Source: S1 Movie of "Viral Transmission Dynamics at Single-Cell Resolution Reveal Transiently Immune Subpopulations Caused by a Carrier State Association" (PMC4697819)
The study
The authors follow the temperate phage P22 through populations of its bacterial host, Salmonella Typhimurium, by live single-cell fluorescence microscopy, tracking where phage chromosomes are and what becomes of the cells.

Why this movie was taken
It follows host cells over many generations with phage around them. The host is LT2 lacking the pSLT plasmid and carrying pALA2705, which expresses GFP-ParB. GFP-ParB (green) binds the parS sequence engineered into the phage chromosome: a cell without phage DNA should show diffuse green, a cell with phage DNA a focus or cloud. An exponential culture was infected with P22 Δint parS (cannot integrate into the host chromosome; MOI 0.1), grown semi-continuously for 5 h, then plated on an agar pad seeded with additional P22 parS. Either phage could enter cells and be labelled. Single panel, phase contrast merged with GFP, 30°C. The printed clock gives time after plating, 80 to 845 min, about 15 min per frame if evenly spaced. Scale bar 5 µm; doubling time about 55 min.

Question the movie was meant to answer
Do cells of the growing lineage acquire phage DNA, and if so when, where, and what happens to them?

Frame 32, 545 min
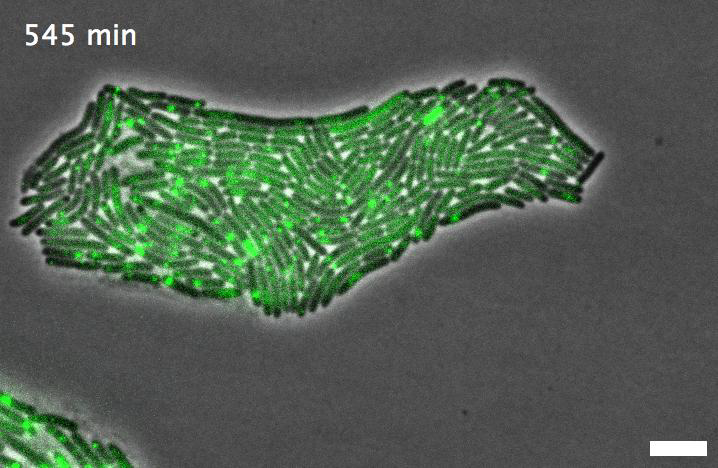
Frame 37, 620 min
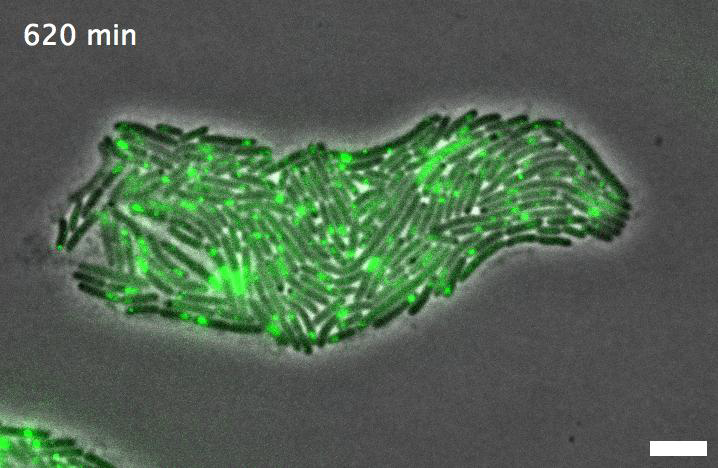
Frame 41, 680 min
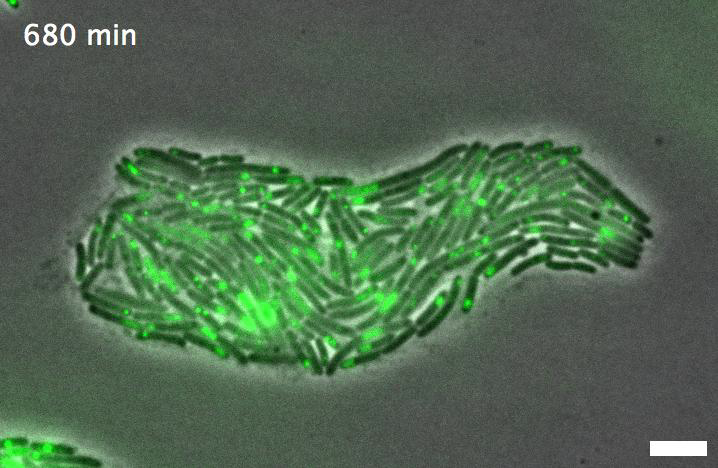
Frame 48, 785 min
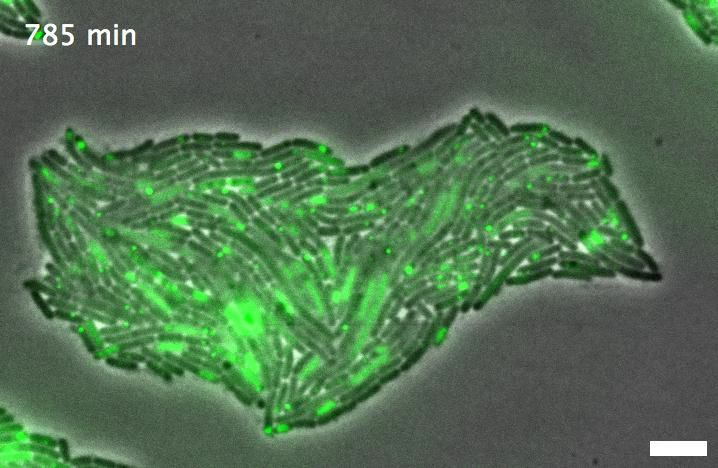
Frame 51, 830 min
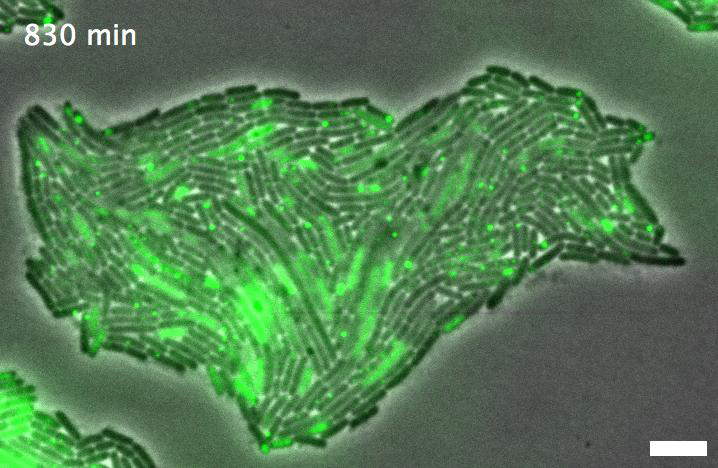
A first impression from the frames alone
Two colonies infected more than 100 min apart resume expansion at about the same time. Seen: the neighbour has clear GFP-ParB foci from 305 min and the main lineage only from 410 min. The neighbour's visible part shrinks from about 485 to 665 min and spreads again from about 755 min, with files of darker, focus-poor rods at its edge by 815-845 min. The main lineage stalls from 545 to 680 min and expands after 710 min. Inference: if recovery depended only on time since each colony was infected, the neighbour should recover first. Near-coincidence suggests a shared trigger, such as a fall in free phage, adsorption of virions to debris, altered host physiology, or nutrients from lysed cells. Only part of the neighbour is in view, so drift or reorientation could mimic its retreat and return.

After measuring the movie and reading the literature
Neighbour colony's apparent retreat was mostly field drift
A neighbouring bacterial colony seemed to shrink and regrow in step with the main one largely because the field of view drifted; with drift removed, the small part of its edge in view starts advancing about an hour or more before the main colony does.

The claim was that two colonies infected more than 100 minutes apart resumed expansion together, hinting at a pad-wide trigger. Only two colonies exist in the movie, one of them partly in view, so whole-colony recovery of the neighbour cannot be measured and no cause can be tested.

The infection order holds. The neighbour carries bright foci at 305 min; the main lineage shows distinct foci from 410 min. The display scale steps at that frame, but under one scale just before it the neighbour's peaks are already higher, so the order is sound and the gap roughly 90-105 min. The main stall also holds: area stays near 87,000-89,000 px from 545 to 695 min and then climbs.

The neighbour's retreat is mostly not biology. Background specks and the stalled main colony slide down and right together; the speck moves 97 px (8.5 um) downwards from 485 to 755 min and 28 px back by 845. A mark fixed to the optics gives false reassurance. The drift carries the neighbour out of the corner and brings it partly back.

I then measured the neighbour's edge with five drift references. At 485-605 min they disagree in size: the sum is -2.6 px with the speck and about -10 with the main colony as reference. A small real retreat, beside lysis debris, is therefore likely. From 605 min they agree: the edge advances in 5 of 5 references in each half hour, by 2-5, 7-8 and 5-7 px. Meanwhile 19 of 20 segments of the main edge stay at or below 1.2 px per frame up to 695 min; one moved faster than the neighbour. The main edge picks up at 695-725 min. The visible neighbour edge thus leads by about 60-105 min, rather than coinciding.

What is seen is this order in one pair. That it reflects each colony's own time since infection is inference: onset to renewed advance is about five hours in both, which is the first reader's own refuting condition, but one stretch of edge may not represent the colony, and pushing cannot be told from division. A loose common influence remains untested; the evidence offered for it has gone.

The source paper describes stall and recovery of this lineage in general terms and lineages infected at different times in Fig 3. None of Figs 1-6 or S1 Fig shows this field or compares colonies. The nearest opened papers do not report such timing in the passages read. This is a drift artefact with a modest corrected observation behind it.

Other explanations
(1) Shared pad-wide trigger with synchronous recovery: the coincidence that prompted it is absent after correction; for it, only that a colony out of view could differ; about 0.1; a loose common influence is untested. (2) Local stretch only: the neighbour as a whole stalled or recovered at another time. For: 1 of 20 main segments moved out during its stall. Against: advance is sustained to 845 min. About 0.3. (3) Outward pushing or sliding, not regrowth, at 605-695: edge tracking cannot exclude it; later files of dark, focus-poor rods show growth by 785-845; about 0.15. (4) Speck B moved by itself, as speck A did from f36: rejected for the early advance, since main-colony references give the same result.

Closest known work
PMC4697819 (source; opened): nearest. Same movie, same loss of immunity and new P22-free cells; no between-colony timing. PMC3573128 (opened, passages): P22 carrier cells segregate asymmetrically and siblings dilute inherited product; no recovery timing. PMC11831127 (opened, passages only): temperate phage spread among E. coli biofilms; the passages found do not compare recovery times of cell groups. PMC13082703 and PMC3386622 (not opened; abstracts): spatial structure and phage; no such timing in the abstracts. Left as new: only a one-pair timing difference, which the source model would lead one to expect.

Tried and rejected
Raw visible neighbour area as growth: rejected, dominated by drift. The fixed dark mark as proof of no drift: rejected, it stays while specks and colonies move. Speck A as reference after f35: rejected, it jumps relative to B. Automatic focus counts for onset: rejected, the jump at f23 coincides with a display step. Segmentation at f41, f50, f51 failed in a check and was redone in a check. Vertical edge shifts replaced by normal displacement; same order of recovery. Cumulative neighbour displacement over 605-695 in one step could not be measured, no overlap.

